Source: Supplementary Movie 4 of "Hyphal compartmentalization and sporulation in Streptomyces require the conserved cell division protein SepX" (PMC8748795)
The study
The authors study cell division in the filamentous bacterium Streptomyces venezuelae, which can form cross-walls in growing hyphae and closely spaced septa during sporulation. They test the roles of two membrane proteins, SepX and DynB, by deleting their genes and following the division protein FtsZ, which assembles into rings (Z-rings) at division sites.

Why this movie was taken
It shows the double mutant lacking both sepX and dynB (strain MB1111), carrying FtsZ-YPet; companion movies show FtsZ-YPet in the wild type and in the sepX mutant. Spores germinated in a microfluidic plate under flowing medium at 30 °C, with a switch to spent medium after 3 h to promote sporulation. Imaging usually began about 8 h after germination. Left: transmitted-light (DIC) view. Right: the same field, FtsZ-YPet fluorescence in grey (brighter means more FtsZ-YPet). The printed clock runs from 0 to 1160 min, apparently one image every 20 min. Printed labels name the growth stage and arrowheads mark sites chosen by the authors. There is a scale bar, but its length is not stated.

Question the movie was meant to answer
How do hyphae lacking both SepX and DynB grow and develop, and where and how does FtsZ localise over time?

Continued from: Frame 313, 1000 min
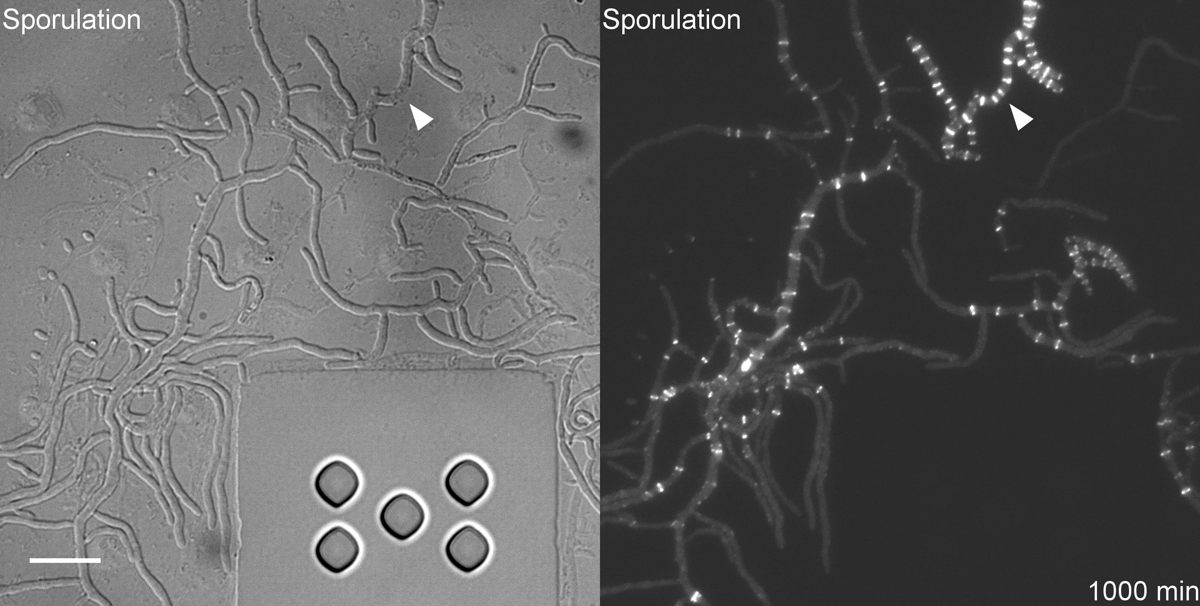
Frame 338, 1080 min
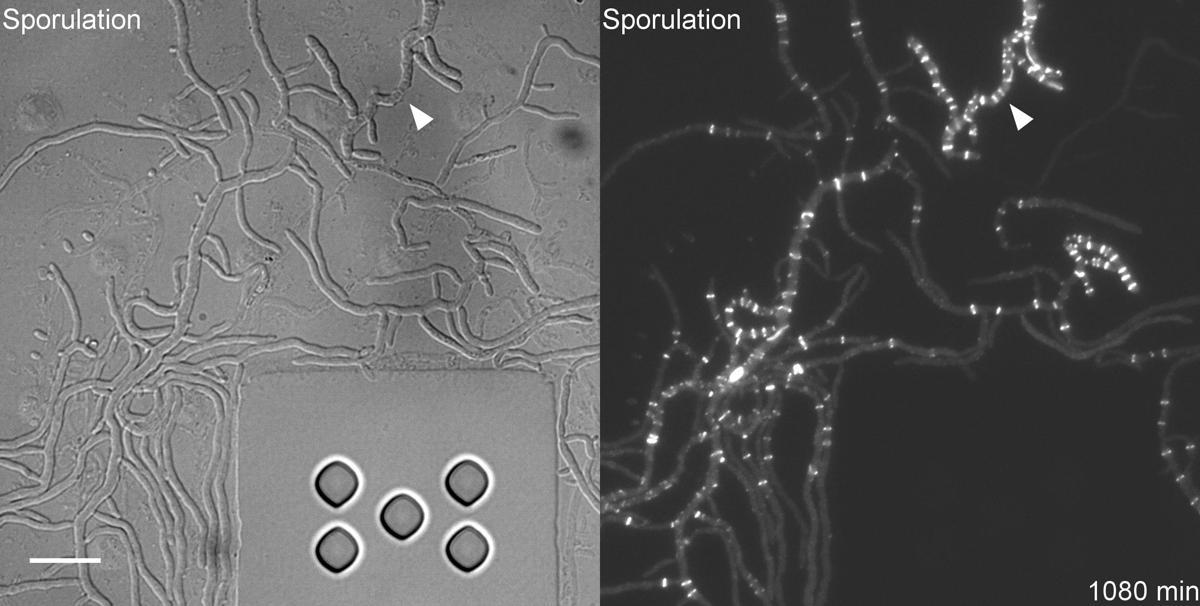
The double mutant starts a third sporulation-type division zone while its first moves on to septum formation. In a looped side branch of the lower-left tangle, scattered FtsZ foci at 1000 min become a ladder by 1040 and brighten through 1080. The hooked ladder also matures: its crowded, speckled assemblies resolve into fewer, stronger cross-bands, probably as neighbouring polymers merge or compete for FtsZ. Building a ladder therefore does not strictly require SepX or DynB.

In the marked branch, rings that were sharp at 1000–1040 become uneven patches by 1080, when fine lines crossing the branch in DIC show that at least some rings have built septa. Much of this ring loss may therefore be normal: in the companion wild-type movie, ladders also break into foci as spores constrict, about two to three hours after they form, a similar interval. One feature does not fit orderly completion: FtsZ in the right side branch forms a long lengthwise streak by 1080, so polymers there have probably slipped out of the ring plane for lack of anchoring.

Near the loop, the axial filament and dense mass persist without forming rings. Elsewhere growing tips advance, and new single bands appear along hyphae beside the pillar block, so vegetative growth continues.

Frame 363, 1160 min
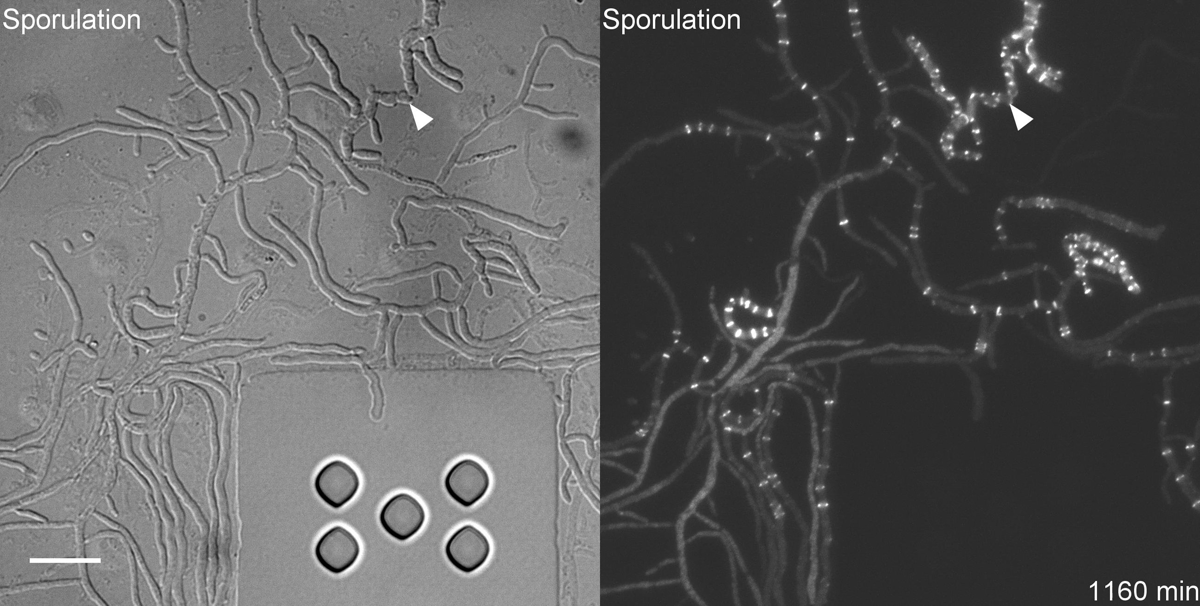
A second wave of collapse hits the double mutant, ending most division in its largest surviving hypha. Between 1080 and 1100 min the neighbouring hypha and many connected branches lose their bands, axial filament and dense mass together, leaving brighter diffuse FtsZ-YPet as the polymers release their protein, probably because membrane potential and GTP fail. That signal fades only slowly through 1160, while the tangle's core shrivels, so full leakage is not yet seen.

The hypha was not one open compartment. By 1100 a short sharp-edged segment, where a bright band stood at 1080, and the branch beside it are far darker than the hypha on either side, and by 1160 the two flanking stretches fade at different rates. Cross-walls probably separate them. The looped branch, its ladder sharp and bright throughout, was probably sealed at its base too; its rings have lasted about two hours without SepX and DynB.

Other ladders break up. The hooked one is orderly at 1100 but turns to foci by 1140–1160. The marked branch grows patchier while septa sharpen in DIC; it kinks and pinches at a septum, leaving rounded segments beside it by 1160. Some septation has thus been completed, and ring loss there is probably part of it, but the segments are uneven and no regular spore chain forms. Elsewhere, a tip extends over the pillar block and new bands accumulate in upper hyphae, so survivors keep growing and assembling FtsZ.

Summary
*Streptomyces* hyphae grow at their tips, while FtsZ rings direct either occasional cross-walls or sporulation ladders. The *sepX dynB* double mutant extends and branches throughout, so polar growth works without both proteins. FtsZ-YPet assembles from the start, but many vegetative sites become unstable: single bands split, tilt, curl or smear (160–620 min), and one becomes a lengthwise filament by 780. A few bands hold for hours, and one of these, behind the left tip, builds a visible cross-wall by 520.

Lysis is marked from 620 min. At 640–660 large stretches narrow and lose their FtsZ bands, and by 720 most of the left hypha has emptied, while many side branches survive and regrow. In survivors, FtsZ ladders form in the marked upper branch (840–900), a hooked branch (920–1000) and a looped branch (1000–1080). The first two break into foci, and the marked branch shows septa by 1080 and rounded segments by 1160; the younger looped ladder stays sharp. A second collapse at 1080–1100 removes bands from the largest surviving hypha. No regular spore chain is resolved.

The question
The movie answers this largely. Double-mutant hyphae grow and branch well, but repeatedly lyse in large sections. During growth, FtsZ forms scattered bands that often lose ring shape (480 min; zigzag at 720), though some persist and at least one builds a cross-wall (520 min). During sporulation, it forms dense but uneven ladders (900 min), and some septa are completed (1160 min). FtsZ can therefore assemble and work without SepX and DynB, but its organisation is often poor. In the companion movies, wild-type ladders are regular and break into foci as spores constrict, and neither the wild type nor the *sepX* mutant shows wholesale collapse, though one thin *sepX* hypha fades to a ghost. Those movies are shorter and show one field each, and without a *dynB* single mutant the defects cannot be assigned to DynB or to the combined loss. How many bands build septa remains unknown.

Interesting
1. FtsZ bands vanish, and hyphae narrow, before diffuse FtsZ-YPet falls: by about 40 min in the left hypha, which then empties quickly, and by about 40 min in the upper-right hypha, which then fades over hours. Loss of turgor, membrane potential or GTP may precede leakage. The order is clear in two hyphae; the cause is a guess. Test with a membrane-potential dye and propidium iodide.

2. The cross-wall behind the left tip bows toward the failing hypha at 660 min and protects the tip until after 700. Vegetative cross-walls made without SepX and DynB can thus hold pressure, but may be too few to contain damage; fewer cross-walls were proposed to explain large-scale lysis in a *sepH* mutant [PMC7968930]. The seal is clear; the scarcity is unmeasured. Test with a membrane or wall dye, then laser-puncture one compartment and follow neighbours.

3. Ladder break-up here may be mostly completion, not failure: it comes about two to four hours after assembly, broadly as in the wild type, and septa appear where rings dissolve. The sharp looped ladder is younger, about two hours old. The lengthwise FtsZ streak is harder to explain that way. SsgB, proposed to recruit FtsZ to sporulation sites [PMC7968930], may guide assembly without the missing proteins. Moderate confidence on timing, low on SsgB. Test by imaging septal wall and FtsZ together across many ladders aligned by age.

